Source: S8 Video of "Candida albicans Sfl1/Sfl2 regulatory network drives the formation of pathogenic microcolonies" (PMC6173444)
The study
The authors grow the fungus Candida albicans on surfaces under continuous liquid flow, as a model of growth in the saliva-washed mouth, and test which genes and transcriptional regulators affect how it attaches and grows there.

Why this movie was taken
It is one of a set filming wild type and regulator deletion mutants in the same flow chamber. The strain here is a homozygous deletion of TYE7, a transcriptional regulator. Cells are in YPD medium at 37°C on a plastic slide, with a shear force of 0.8 dynes/cm2; flow is from right to left. Single-panel time-lapse darkfield microscopy, no fluorescent marker. The red clock at upper left gives hours (0.00 to 9.00 h). For the first 2 h (attachment phase) the medium carries 1×10^6 cells/ml and images are 2 min apart; from 2 h on (growth phase) the incoming medium is cell-free and images are 15 min apart. Overall image brightness is not constant, which the paper does not explain. Red scale bar 100 µm.

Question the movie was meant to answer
How do cells lacking TYE7 attach to the surface under flow, and what, if anything, do they form there over time?

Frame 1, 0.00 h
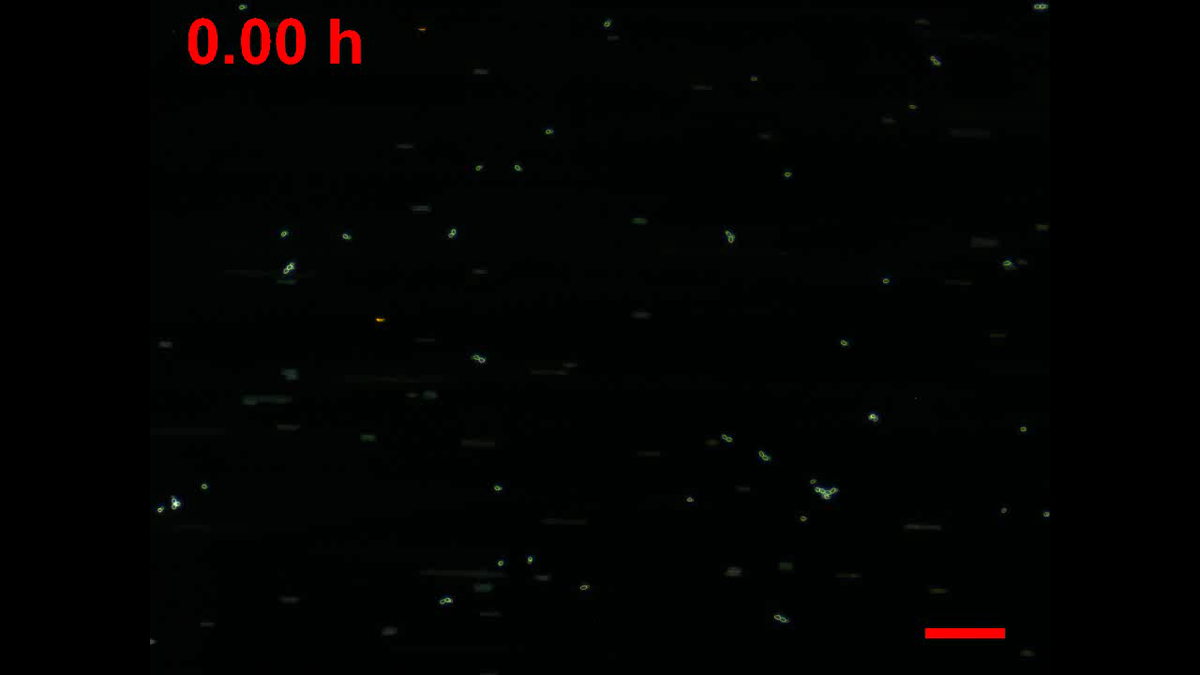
Candida albicans cells lacking TYE7 are just beginning to meet the plastic, and the population is still mostly single, compact yeast-form cells with no visible filaments. In this fungus, yeast cells carried in the medium first touch a surface and hold on through wall adhesins. At 37°C in rich medium, attached cells can then bud or switch to hyphae, which carry further adhesins such as Als3 and Hwp1 and can bind neighbours into a biofilm. Tye7 is known from other work to activate glycolytic genes and to restrain filamentation in low oxygen, so its loss could affect energy supply, growth form or cohesion. Flow tests each step, because a cell stays only if its bonds withstand the drag.

Several dozen cells scatter light as compact, sharp points, so they were nearly stationary during the exposure and are probably on the surface, though one frame cannot show how firmly they hold. Others are smeared along the flow axis: they are still being carried, and the longest, faintest streaks are probably cells in faster fluid farther from the wall. A few doublets and one small cluster could be budding cells or clumps that arrived together. The surface is otherwise bare, with no biofilm yet.

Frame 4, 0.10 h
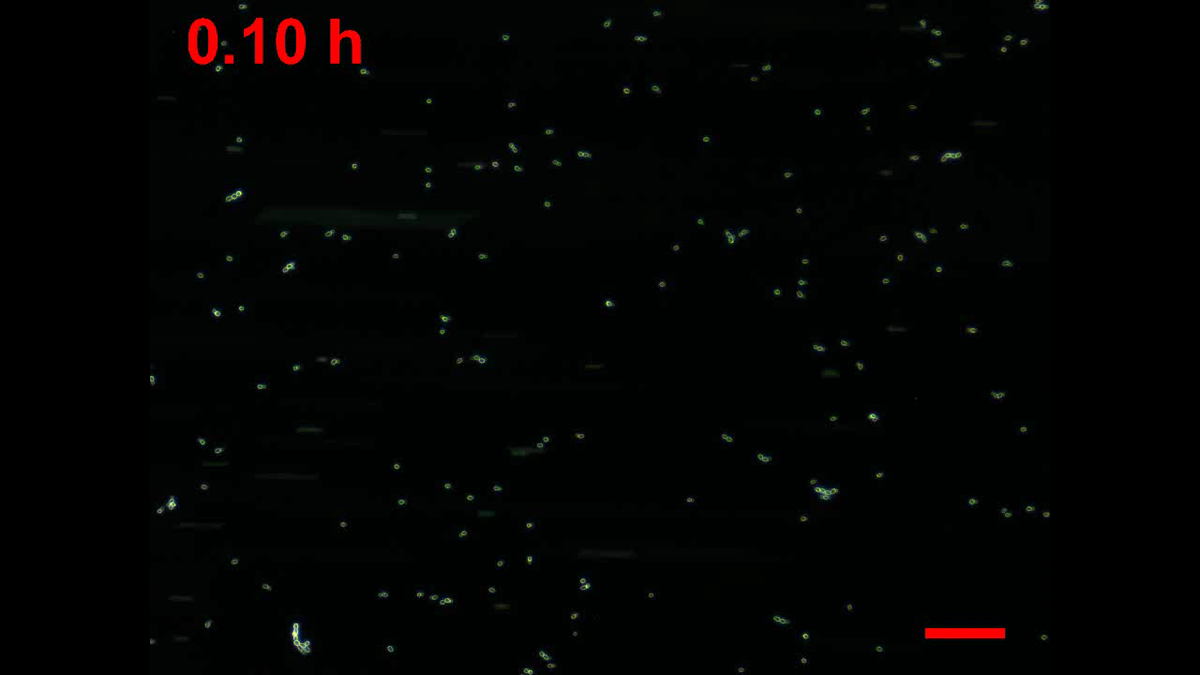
The tye7 mutant cells are landing quickly and mostly staying. The stationary population nearly quadruples in six minutes, from about 37 to about 140 cells or small groups. This is far too fast for division, since Candida needs about an hour or more per doubling, so the gain is capture from the medium. Nearly all the cells that looked stationary at the start hold their exact positions, including the doublets and the small cluster. This supports the earlier guess that sharp points are attached cells and shows that their bonds withstand the drag. Loss of Tye7 therefore does not prevent first adhesion, probably through wall adhesins already present on the yeast cells.

New cells settle singly or as small groups across the surface, without obvious preference for existing ones. A larger clump has also arrived near the downstream end; it apparently slipped or rolled over 100 µm with the flow within two minutes, so its hold is probably still weak. No filaments are visible yet.

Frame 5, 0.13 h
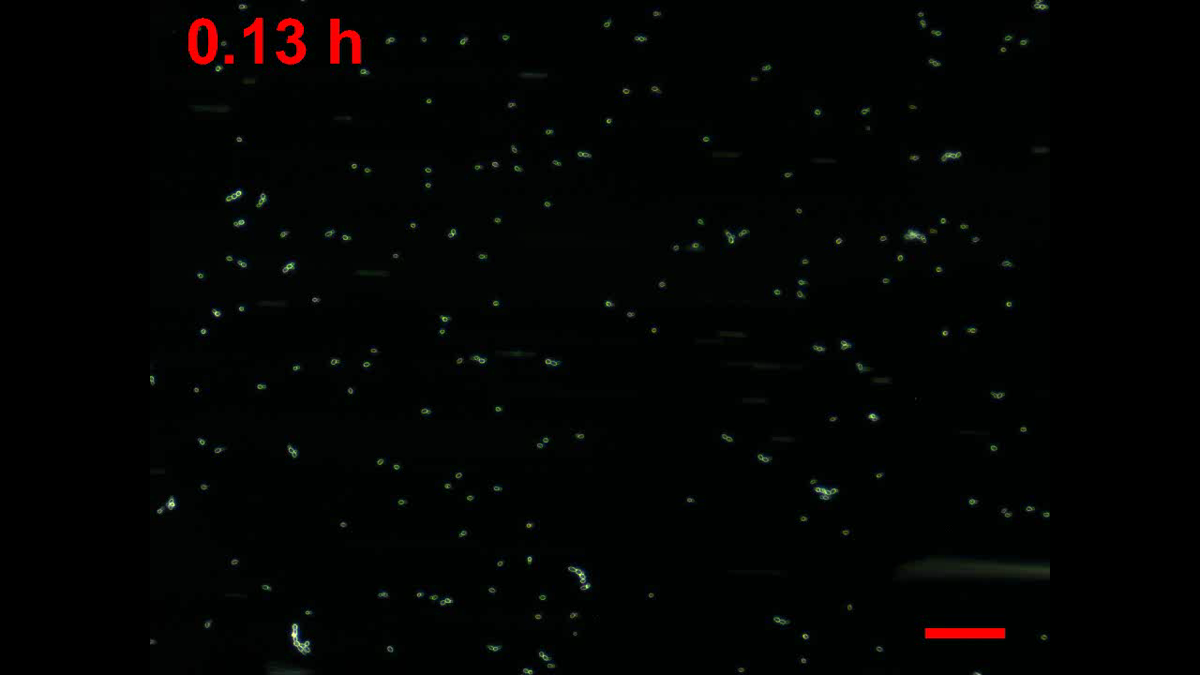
The tye7 mutant keeps capturing cells from the flow, and some now settle against cells already on the plastic. In one downstream-to-upstream sample of the surface, all of the roughly thirty cells and groups present two minutes ago are still there, and about seven single cells have joined them, so attachment far outpaces loss.

A doublet has become a cluster of several cells, a single cell a trio, and a chain of about five cells has lodged beside cells already attached. Two minutes is too short for budding to explain this, so these are arrivals. They suggest cell-to-cell adhesion or trapping in slowed flow, although chance landings could contribute; my earlier impression of no preference for existing cells may need revising. The chain probably formed in suspension, from daughters that stayed joined or from clumping.

The larger clump that slipped earlier has held its position, so it has gained enough contacts to resist drag, at least briefly. Cells remain yeast-form.

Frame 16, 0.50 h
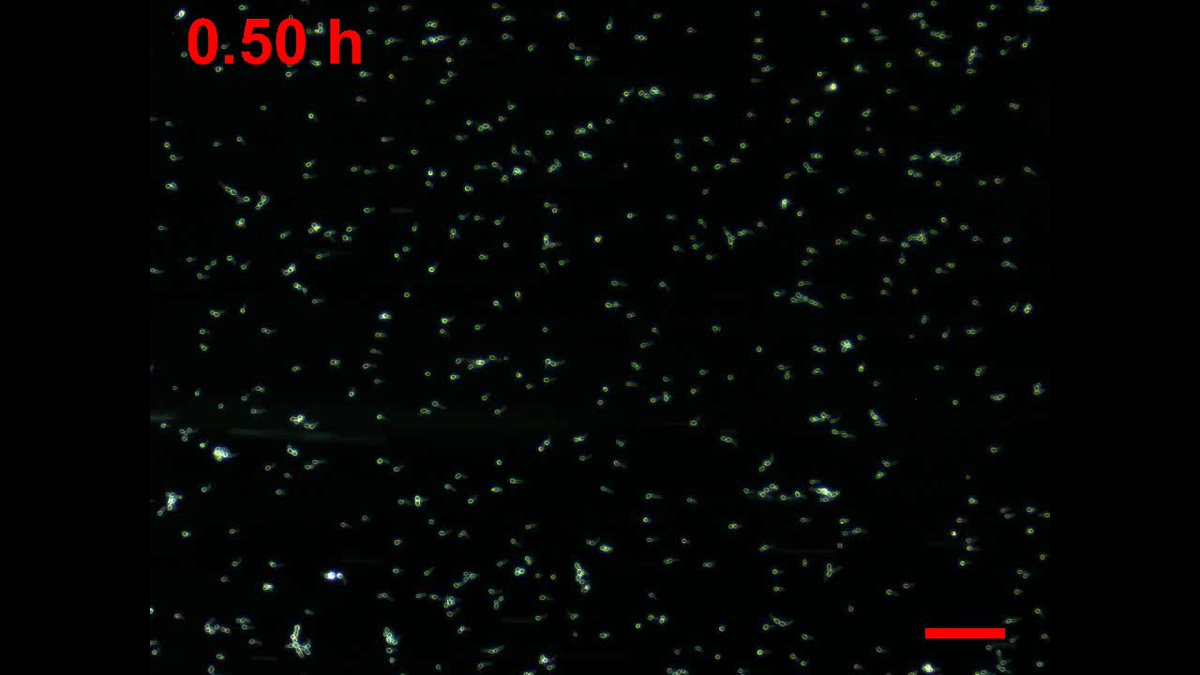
The tye7 mutant appears to begin switching from yeast to filament while still recruiting cells. Many attached cells that were plain ovals now carry one short, thin projection, faint at first and clearer by half an hour. These are probably germ tubes, the first stage of hyphae, induced by 37°C and rich medium; some of the faint tails could be scattered light. If so, initiation does not require Tye7. Most projections point upstream, perhaps because a tube tip anchors the cell while drag swings its body downstream.

Stationary cells have increased more than twofold in 22 minutes, still mainly by capture, and most followed cells kept their positions. Groups also grow by recruitment: cells have collected in a row downstream of one early cluster, consistent with trapping in its wake or cell-to-cell adhesion, as suspected earlier. Holding is not absolute, since an upstream clump enlarged and then shrank within minutes, apparently losing cells. The surface still carries scattered cells and small groups rather than a biofilm.

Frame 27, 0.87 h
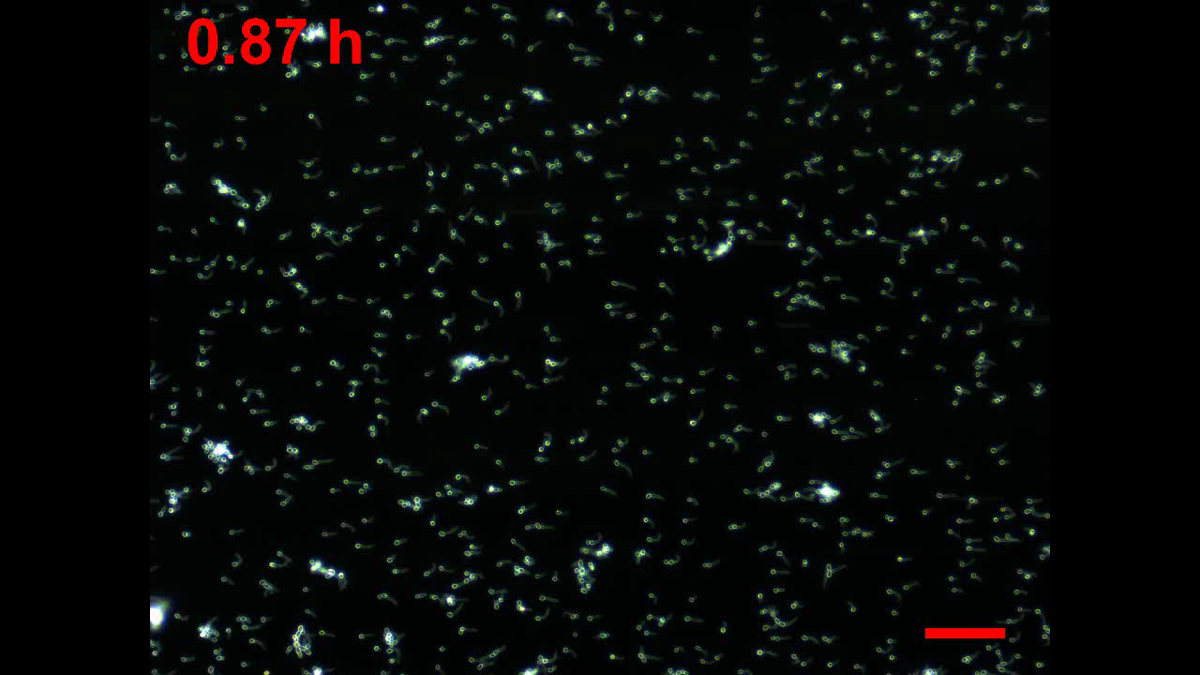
The tye7 mutant is extending its projections into unmistakable germ tubes, so the earlier doubt about scattered light can be dropped. Many now reach roughly one to three cell lengths, and some are curved or hooked. Polarised tip growth would produce this, so Tye7 is not needed to start or continue early hyphal growth here. Most tubes still point upstream, yet the followed mother cells hold their positions while the tips advance. This weakens my suggestion that the tip anchors a swinging body: the body itself is held, although drag may have set its initial orientation.

Capture continues, with a smaller proportional gain than before, and groups grow brighter and thicker at several sites as cells pile up, probably through cell-to-cell adhesion on young hyphae. These groups remain changeable: one downstream group enlarged and then lost cells or rearranged, while a neighbouring compact clump loosened. A large clump also lodged at the downstream edge. There is still no continuous biofilm.

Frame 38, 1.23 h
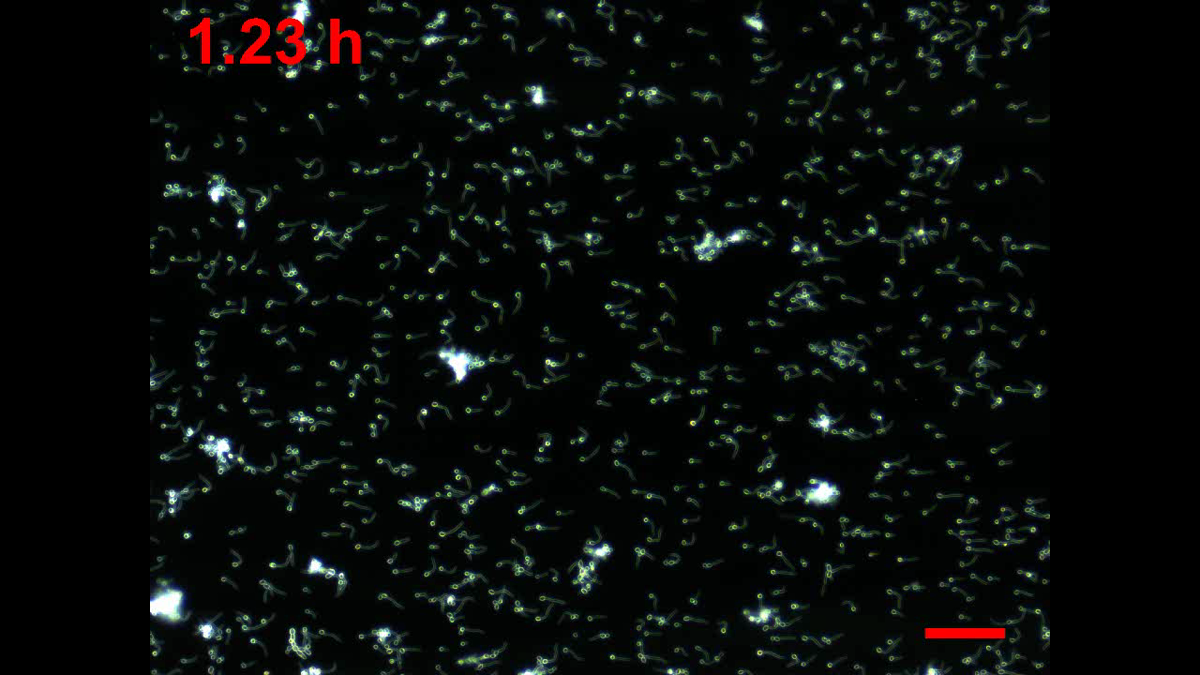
The tye7 mutant is now in sustained hyphal elongation, while its biomass builds up mainly at a few sites. Attached mother cells stay put as their tubes lengthen, many to about 15-30 µm. In the wild-type movie isolated filaments are no longer than this at the same time (median about 20 µm, mother cell included, against about 24 µm here), so losing Tye7 causes no early stall of tip growth. Some tubes now reach or cross neighbours, which adds possible contacts for hyphal adhesins.

Scattered cells increase little, but several groups grow in steps. One downstream group compacts, then abruptly enlarges between 1.00 and 1.07 h and largely holds afterwards; an arc-shaped group extends upstream, and another clump swells mainly in the last few minutes. Such jumps point to capture of cells or clumps rather than growth, probably because protruding hyphae and piled cells snag material. Cohesion remains uneven: a loosened upstream group stays open and thin. Most plastic between groups is still bare, so there is no continuous biofilm.

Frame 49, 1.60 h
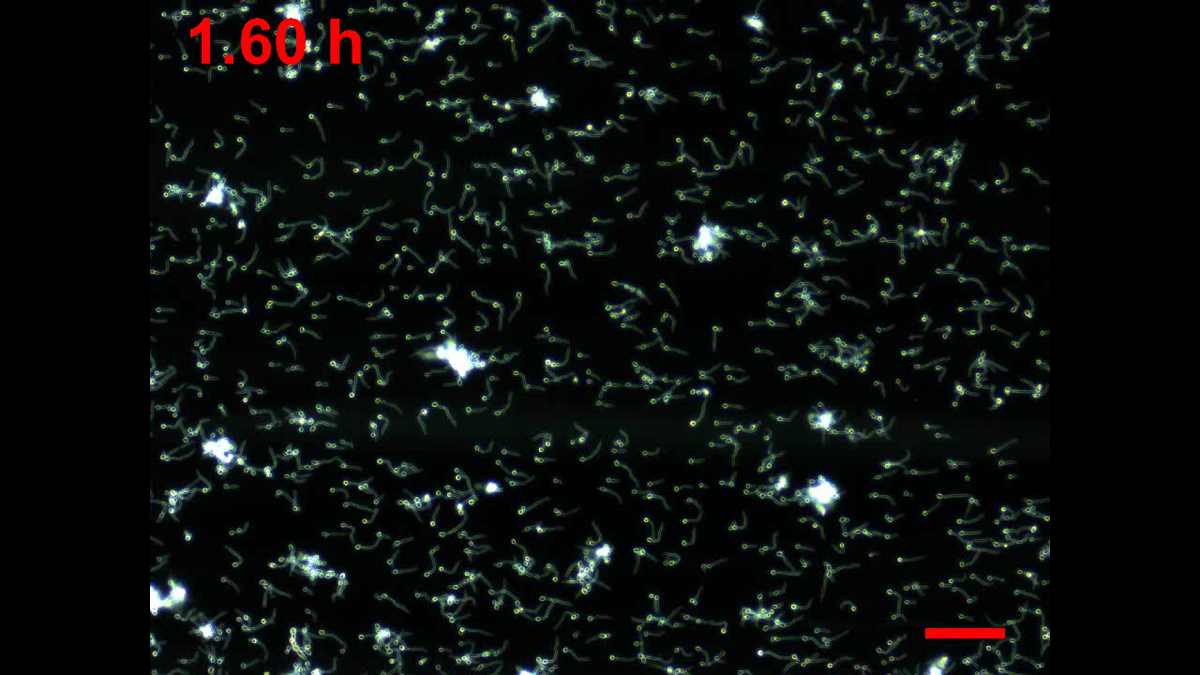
The tye7 mutant keeps lengthening its hyphae, while its larger groups are remodelled by flow. Mother cells hold their positions as many filaments reach roughly 20-40 µm, so polarised growth continues without Tye7. More hyphae now cross or touch neighbours, forming loose local meshes, but scattered cells increase only modestly.

The groups change in both directions. One large clump gains a blurred downstream tail by 1.30 h that persists, probably cells or filaments tethered at one end and lifted off the plastic. The clump at the downstream edge splits into lobes or loses material over the same few minutes, and a small compact group spreads into an open one. The elongated mid-field group first thickens in both lobes, and its upstream lobe steepens by 1.50 h; between 1.53 and 1.57 h that lobe is gone and the rest is compact and brighter. Drag probably folded the lobe onto the rest, though loss plus new capture is possible. Individual cells thus seem more securely anchored than the piled-up material, whose cohesion is still uneven. There is still no continuous biofilm.

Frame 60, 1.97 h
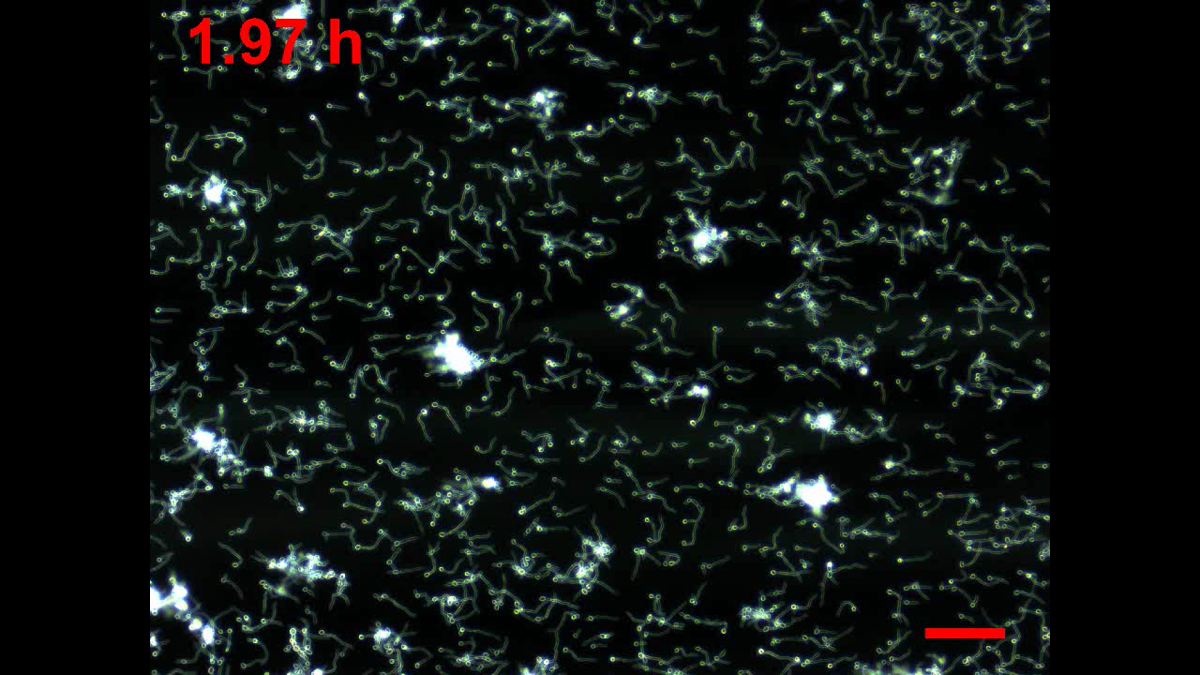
The tye7 mutant ends its attachment phase with single hyphae still anchored and its aggregates still being reworked by flow. Mother cells keep their positions as filaments lengthen modestly, many to roughly 25-45 µm, and contacts between neighbours increase.

The main gains are local. Between 1.73 and 1.80 h, a sparse patch just downstream of a small bright clump becomes an elongated tangle that persists, and by 1.90 h a looser group nearby abruptly widens, its new part blurred as if lifted off the plastic. Both are too sudden for tip growth. Since much of the added material looks filamentous, some may be germinated cells torn loose upstream and recaught, rather than fresh yeast.

Elsewhere, one downstream clump's core slips about 20 µm, leaving a strung-out trail, and a compact upper clump loosens. Cohesion thus yields without complete loss. There is still no continuous biofilm; once the medium is cell-free, further gain must come mainly from growth or recapture.

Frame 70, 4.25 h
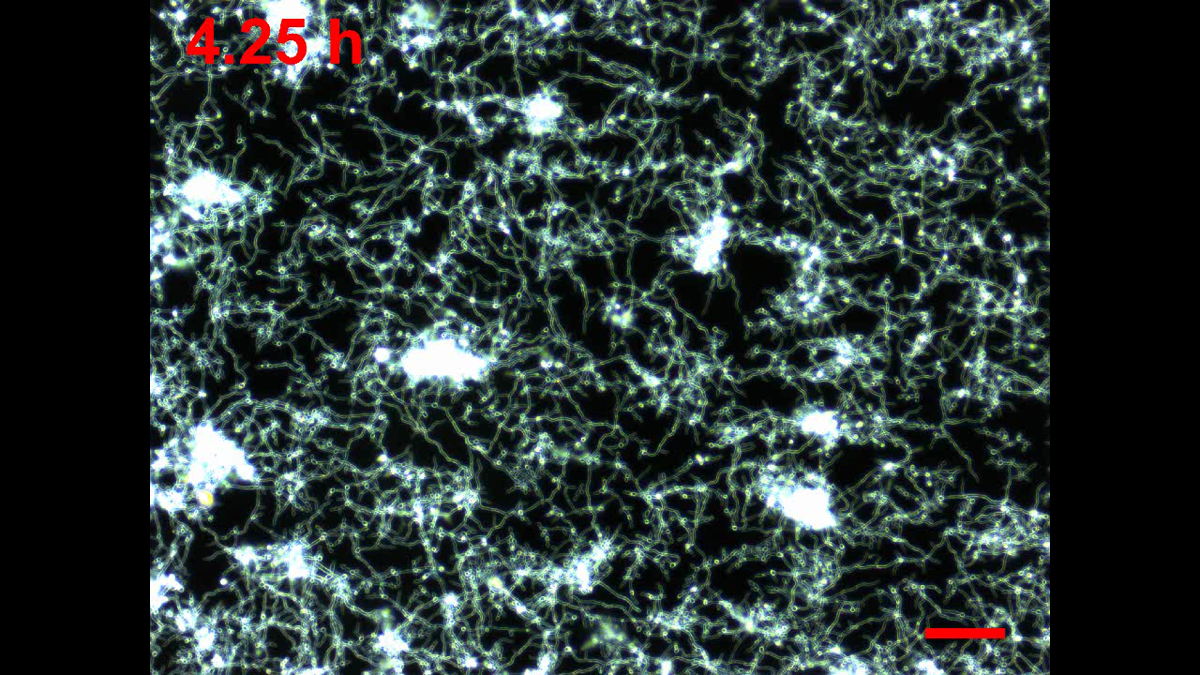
The tye7 mutant now builds biomass mainly by growth, knitting separate filaments into an open hyphal network over most of the plastic. With the medium cell-free, more than nine in ten followed cell positions are still occupied at 2.75 h, against about half in the wild-type movie, so these cells are firmly retained. Their hyphae lengthen steadily; one grows from roughly 60 to 110 µm between 2.25 and 3.25 h, so sustained tip growth does not require Tye7. From about 3 h, short projections and small round bodies multiply along the filaments. They are probably branches and lateral yeast buds, though recaptured cells could contribute.

The piled-up material is less secure. Between 2.50 and 2.75 h the clumps shed together and lose about 40% of their dense area, most at the downstream edge, while single cells stay as bright as before. The wild type also loses many cells in this interval, so a brief flow disturbance is possible. The main clumps regrow by 3.25 h, probably as hyphae spread from what remained. A compact body caught at the mid-field clump's downstream end by 3.50 h is gone by 4.00 h, and another sits farther downstream at 4.25 h: capture without lasting adhesion. This looks like an early biofilm, still patchy with bare gaps.

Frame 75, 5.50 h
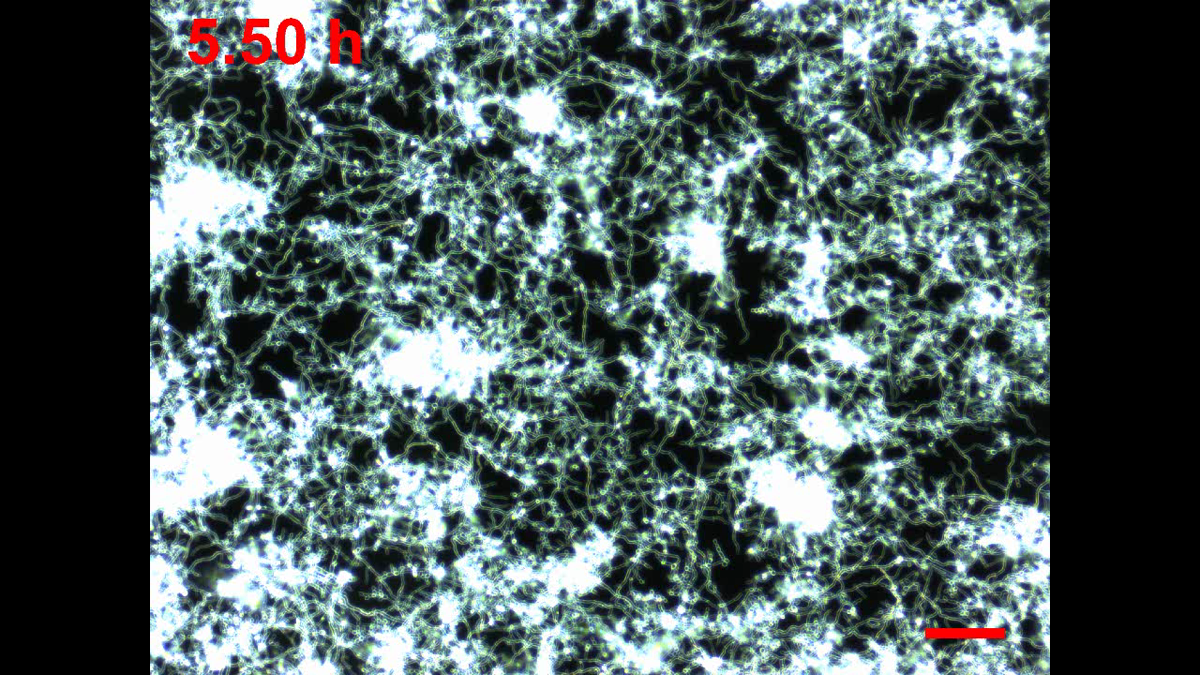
The tye7 mutant is thickening its hyphal network from within, as filaments probably branch and bud off lateral yeast. Most of the long hyphae stay in place while small round cells and short side projections crowd along them, so patches of open mesh become dense tufts. The rise is gradual and widespread under cell-free medium, which favours growth over capture. Scatter saturates in thick areas, so brightness overstates the gain there.

The large clumps hold their sites and spread outward with ragged, filament-like margins, suggesting that their cells are proliferating and knitting into the surrounding mesh. Weakly held material still goes: the small compact body downstream of the mid-field clump is gone by 4.50 h, so it was probably another loosely captured aggregate. A downstream group swells, and between 5.25 and 5.50 h its downstream edge blurs and reaches over the neighbouring gap, probably as filaments lift off the plastic and trail in the flow, without visible loss. Gaps narrow but persist, so this early biofilm remains patchy, though net accumulation clearly does not require Tye7.

